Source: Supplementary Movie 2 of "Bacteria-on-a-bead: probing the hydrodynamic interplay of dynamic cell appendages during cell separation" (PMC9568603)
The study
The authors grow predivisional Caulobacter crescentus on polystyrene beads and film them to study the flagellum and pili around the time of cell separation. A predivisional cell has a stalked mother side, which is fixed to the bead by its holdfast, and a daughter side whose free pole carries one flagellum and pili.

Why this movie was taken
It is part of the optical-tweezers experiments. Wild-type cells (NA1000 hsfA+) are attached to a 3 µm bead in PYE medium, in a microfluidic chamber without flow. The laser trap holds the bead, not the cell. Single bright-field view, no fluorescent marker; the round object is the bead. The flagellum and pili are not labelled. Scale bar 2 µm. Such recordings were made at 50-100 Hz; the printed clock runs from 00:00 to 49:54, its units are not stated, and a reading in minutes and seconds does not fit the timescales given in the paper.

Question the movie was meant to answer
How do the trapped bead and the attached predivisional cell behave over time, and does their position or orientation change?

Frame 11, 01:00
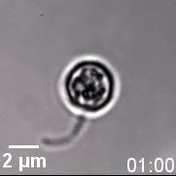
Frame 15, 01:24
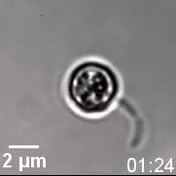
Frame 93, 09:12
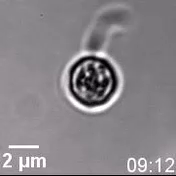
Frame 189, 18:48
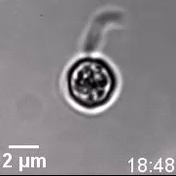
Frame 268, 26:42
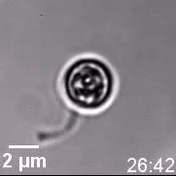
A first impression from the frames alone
The bead's offset in the trap points toward the trailing daughter, against the expected push, and seems to vanish or change sign during reversals. Seen in the contact sheets, by eye: during counterclockwise turning the bead centre sits roughly 0.1-0.3 µm from its mean, toward the cell and usually rotated clockwise from the attachment, toward the trailing daughter (frames 29, 43, 86, 93, 129, 357, 471). In two mid-reversal frames this pattern is lost. At frame 72 the bead lies slightly away from the cell, whereas frames 328 and 357, with similar attachment angles, lie toward it. At frame 243 it is near its mean or slightly away, whereas frames 432 and 471 lie toward the cell. Inference: an offset fixed by bead shape or optics would not depend on turning direction, so the offset may report a motor-dependent force. A daughter that only pushed off-axis should shift the bead along the thrust, roughly opposite to what is seen. Drag on the swept cell explains a trailing component and would dominate if motor counter-torque, not thrust, did much of the turning. The outward component stays unexplained. The notes only say that the bead circles with the cell.

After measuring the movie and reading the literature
Trapped bead shifts when the bacterium reverses turning
In one recording, a laser-held bead turned by an attached bacterium sat about 0.15 micrometres off-centre, towards the cell and trailing the turn, and the trailing part shrank or vanished in all five brief reversals; what causes this was not tested.

What could not be tested comes first. The flagellum is invisible, so motor switching is inferred. This bead has no post-release or flagellum-less baseline, trap stiffness is not given, and tilt is not measured. Everything below concerns one cell, five reversals and about 21 reversing frames.

What is seen: in forward turning the bead lies 0.095 µm towards the cell and 0.094 µm to the trailing side, with both signs in 30 of 30 turns. At matched attachment angle the trailing part shrinks in 5 of 5 reversals (mean change 0.076 µm, none of 5,000 null draws), in 19 of 21 frames, and whichever event is left out. The outward part falls in only 3 of 5. A true sign change is not general: raw offset is leading in 13 of 21 reversing frames and inward in 8 of 21. Pose matching weakens the case: event 1 has no good match, and in the other four, ten well-matched frames give a smaller change (p about 0.01), with tangential positive in 3 of 4.

The reader's drag explanation is disfavoured, not excluded. Offset hardly depends on forward speed, and eight slow episodes away from reversals keep it. Only one of these, frames 371-376, is a proper mid-record stall; stalls beside reversals are mixed. Counter-torque as main drive looks weak by my estimate: the bead alone needs about 0.38 pN µm, near my remembered value for the motor. A fixed bead-shape artefact may contribute to the forward offset but cannot change with direction. Tilt remains a live rival (about 17%). I favour a motor-state-dependent flagellar force at about 55%.

The trailing pattern did not repeat in the one other movie opened. In movie 3 a push-only mutant also gyrates counterclockwise, but its bead leads by 0.3-0.9 µm and returns to centre after the daughter leaves at about frame 230. Several cells share that bead and it never reverses, so it is a contrast, not a control. It leaves open that the wild-type cell mostly pulled while turning the same way (0.17).

The source paper, the nearest opened, reports that the flagellum displaces the bead and plots distance and cell angle (Fig. 2), and says switching cannot readily be extracted. Figs 2 and 4 and Supp. Figs 3, 4 and 6 give no cell-frame direction or reversal comparison. That direction and its change in reversals are what is new here: a small, single-cell extension of a known effect.

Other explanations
1) Drag on the swept cell as main cause of the trailing part (reader). For: sign, and estimated size 0.2-0.3 pN (my estimate). Against: near-zero slope with speed and no reduction in the 371-376 stall. The stall test is essentially one episode, and thrust and drag could vary together. About 15%.
2) Counter-torque does most of the turning (reader). For: removes the expected push; flagellar torque rolls C. crescentus rosettes at about 1 rad/s. Against: the bead alone needs about 0.38 pN µm at 4.5 rad/s (water, 0.1 s/frame inferred), about 1 pN µm with the cell (estimate), against about 0.35 pN µm for the motor (memory, unchecked). Untested in the movie. About 8%.
3) Tilt or height change in reversals coupling to trap or imaging. For: daughter focus differs; poor pose matches in event 1 and much of event 4; motion is 3D. Against: well-matched frames still differ (p 0.007-0.013); fitted bead radius changes about 0.01 µm. About 17%.
4) Bead shape, halo or cell contact with the rim. Could give a constant forward part (untested, perhaps 35%), but not a direction-dependent change; three trackers agree. About 3% for the change.
5) Pilus tethering. A pilus pull drags the bead one way and pins the cell for seconds (Fig. 4); these reversals last under 1 s on the inferred clock. About 2%.

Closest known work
Nearest opened: PMC9568603, the source paper. Same: flagellar force displaces the trapped bead during gyration. Left as new: the offset's direction in the cell frame, and its change in 5/5 reversals of this one cell.
PMC7568532 (opened, passages): C. crescentus rosettes moved by as few as one motor, rolled by flagellar torque near a surface. Same: sessile load turned by flagellar torque. Differs: no trap, no bead displacement.
PMC6581867 (opened, passages): predivisional cells on trapped beads; bead displaced by pili, with ΔflgDE used to exclude the flagellum. Same set-up, different force source.
PMC10004597 (abstract only): flagellum-driven bead cargo, Chlamydomonas.
Seven searches showed no body-frame offset across reversals; only openly licensed PMC is covered, so older optical-trap swimming papers may be missed.

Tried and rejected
First attachment-angle detector jumped to a lab-fixed halo (frames 260, 365, 402); replaced by lab-pattern subtraction and a smooth path. First movie 3 tracker locked onto bead texture in frames 1-18; replaced by outer-ring tracking. Linear drag model failed. Trap-centre drift (0.04 by 0.11 µm) does not account for the effect. A broad claim that halted frames keep the offset was narrowed to essentially one stall. Clock: 10 frames advance the counter by 1:00, and movie 3's 301 frames end at 06:00; reading it as seconds:sixtieths gives 0.1 s/frame here and 0.02 s/frame in movie 3, matching 50 Hz (inference).

